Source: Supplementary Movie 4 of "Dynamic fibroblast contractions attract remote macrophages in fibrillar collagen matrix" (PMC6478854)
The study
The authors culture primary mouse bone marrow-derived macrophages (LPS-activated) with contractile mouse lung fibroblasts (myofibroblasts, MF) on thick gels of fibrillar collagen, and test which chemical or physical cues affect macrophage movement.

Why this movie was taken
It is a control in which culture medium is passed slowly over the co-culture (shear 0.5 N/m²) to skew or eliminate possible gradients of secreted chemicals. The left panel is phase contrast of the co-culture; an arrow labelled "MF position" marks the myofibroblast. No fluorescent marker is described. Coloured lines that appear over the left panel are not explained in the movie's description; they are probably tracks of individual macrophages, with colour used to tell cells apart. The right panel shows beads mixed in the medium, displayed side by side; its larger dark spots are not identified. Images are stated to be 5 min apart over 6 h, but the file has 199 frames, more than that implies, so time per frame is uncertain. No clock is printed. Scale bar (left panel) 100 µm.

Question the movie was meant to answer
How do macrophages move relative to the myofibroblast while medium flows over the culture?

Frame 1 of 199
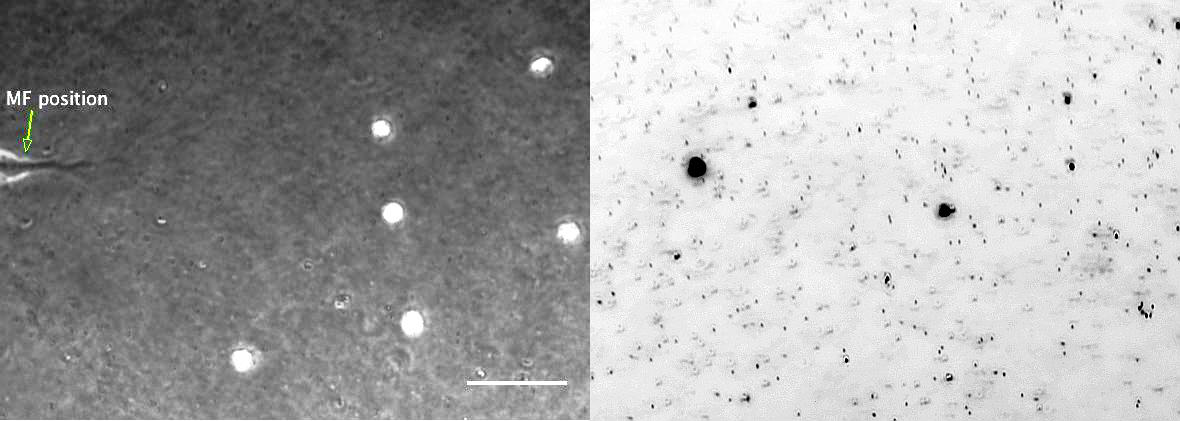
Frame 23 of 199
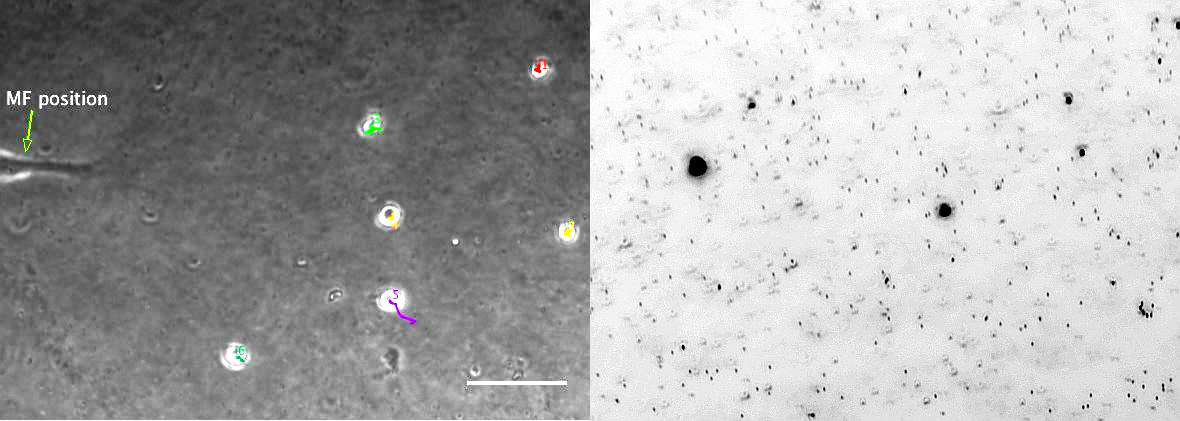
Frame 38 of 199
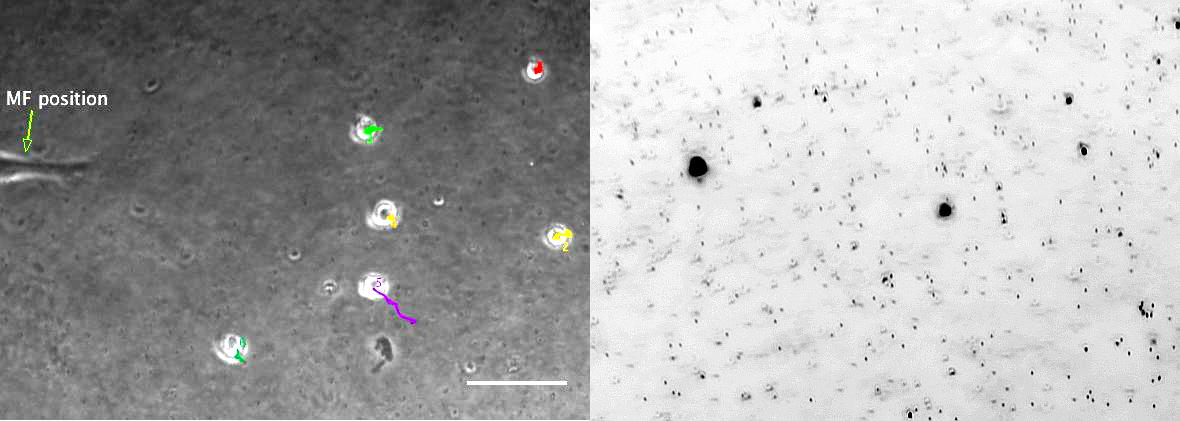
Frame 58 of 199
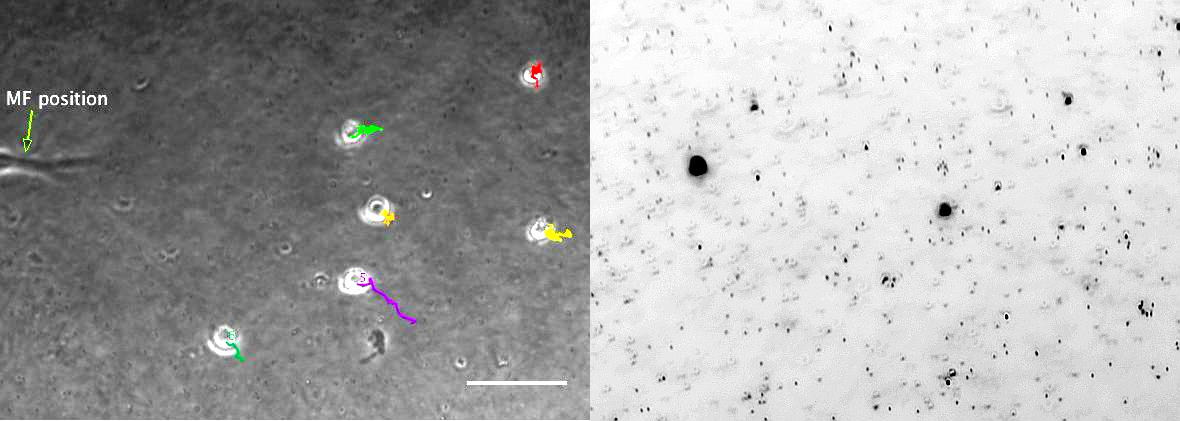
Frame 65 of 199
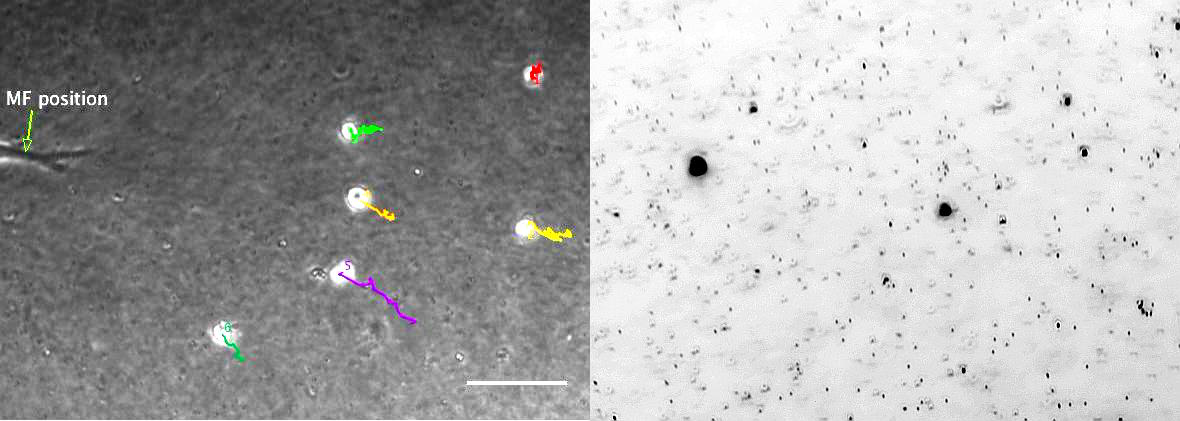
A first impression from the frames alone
All macrophages share a sideways displacement that has a downstream component, and cell 5's net path is partly downstream. Seen: besides any approach, every macrophage ends displaced to the same side of its starting position, across the myofibroblast's axis. The rolling bead-panel aggregate moves obliquely away from the myofibroblast's edge and also toward that side. Cell 5's largest jump, between 81 and 85, lies roughly 30 degrees from the aggregate's heading if the panels share orientation. This corrects my note that cell 5 does not travel downstream: its movement along the myofibroblast axis is upstream, but its large transverse part is downstream. Part of the shift is common to debris and the myofibroblast's process, so it is drift. Cell 5 exceeds that by far. Inference: motion may combine a pull toward the myofibroblast with a flow bias.

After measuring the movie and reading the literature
Sideways macrophage shift: partly drift, flow effect unproven
All six macrophages end up shifted to the same side, but movement of the whole field makes up about 40% of the summed shift, and what is left is with the medium flow in three cells and against it in three, so a push by the flow is not shown.

The test that would decide this, reversing the flow, cannot be run: there is one flow movie, one field, six cells.

What is seen. All six macrophages end higher in the image, by 32 to 200 px. The surface moves too: 16-35 px left and 16-39 px up, with debris followed directly agreeing to about 10 px. Across six analysis settings this is 37-43% of the summed upward shift, from about a fifth for cell 5 to nearly all for cell 7. Five abrupt jumps move all thirds of the field nearly equally, so part of it is whole-frame movement.

What counts against a pure drift account: after subtraction all six residuals still point up (sign test p=0.03), although only cell 5's, 161+-57 px, exceeds twice its error and cell 7's reaches zero in one setting. Four of six cells start below the myofibroblast's axis, so up is toward it for them. Cells 1 and 3 are above it and still go up, which pull does not explain.

Does the flow explain it? The paper's Fig. 2e prints a flow arrow up and right on this field, and bead motion agrees, 20-40 degrees at left and centre and mostly 40-60 at right. The bead panel may be another field or time, so local angles are approximate. Along flow, three cells go downstream and three upstream, with the same signs in every setting. The mean is -1+-10 px at 40 degrees and 20+-14 at 60. No bias is shown; a small one is not excluded.

Cell 5 moves 175 px toward the process tip, 158+-50 by steps. It is the only cell of six to do so by more than two errors, though five of six have the right sign. Its jump is straight up, about 50 degrees from local flow, and ends touching cell 4. The reader's 30 degrees comes from the aggregate at the right edge. Whether pull, chance or attraction between cells drives the jump is untested.

By eye, no-flow Movie 2 converges radially and Movie 3 shows cells and beads moving together.

The source paper prints four of these six tracks with the flow arrow, but I found no along-flow analysis. It says flow had no significant effect while the attracted fraction falls from 68% to 42.5%; my cell-level test gives p=0.0002 and ignores clustering. Related work has macrophages moving against interstitial flow and a macrophage-like line along or across shear. This movie supports neither. What is new is a null result in six cells.

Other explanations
1. Flow pushes or biases cells downstream (first reader). For: 6 of 6 upward residuals; cell 1 (+22,-15) px, with the flow and away from the myofibroblast; cell 6, 20+-11 px. Against: 3 of 6 along-flow residuals are upstream in every setting; mean -1+-10 px at 40 deg. n=6 cannot exclude a mean of about 25 px (40 deg) to 55 px (60 deg), my 95% t bounds. 15%.
2. Cell 5's jump is a meeting with cell 4. For: straight up, ends in contact. Against: 1 event; it then leaves toward the myofibroblast; chance, attraction and pull are not separable. About 35%, for that jump only and not exclusive.
3. Panels differ in orientation. Against: Fig. 2e's flow arrow on the phase-contrast field points up-right (about 37 deg by eye), as the bead motion does. For: dark spots in the bead panel have no match at left, so it may be another field or time and local angles are approximate. 5%.
4. Upstream bias. 3 of 6 upstream, mean near zero. 5%.
5. Random movement plus drift, with no shared cause. Not excluded for the 5 cells within 2 errors; the p=0.03 sign test is weak evidence against. 10%.

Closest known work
Nearest: PMC6478854 (source, opened): same field, tracks, flow arrow; concludes attraction persists under flow. Left as new: only the drift-corrected split along flow, 3 of 6 each way, a null result. PMC10651737 (opened, passages): review saying matrix macrophages move against interstitial flow on collagen I via beta1 integrin, citing Li et al. 2018, searched for and not found; opposite direction, interstitial not surface flow. PMC6550536 (opened, passages): RAW264.7 osteoclast precursors move toward low shear, and along flow in the authors' earlier work; a cell line, parallel-plate chamber, shear range includes about 0.5 Pa, no fibroblast. PMC10995429 (abstract only): model of up- and downstream migration.

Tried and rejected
First tracker merged cells 4 and 5; replaced by one-to-one assignment. 20-frame drift tracking undersampled the upper right; replaced and repeated with six settings. Streak angles by structure tensor incoherent (0.03-0.16), not used. Bead peak at (+4,-7) as static doublets: rejected, 0.008 at lag 0 but 0.062 v 0.004 one-sided at lag 1. My earlier label 'artefact' and title 'mostly moving substrate' withdrawn: drift is 37-43% of the sum and half or more in only 3 of 6 cells at some settings, 4 at others. No known flow-biased cell was available as a positive control for the along-flow test.

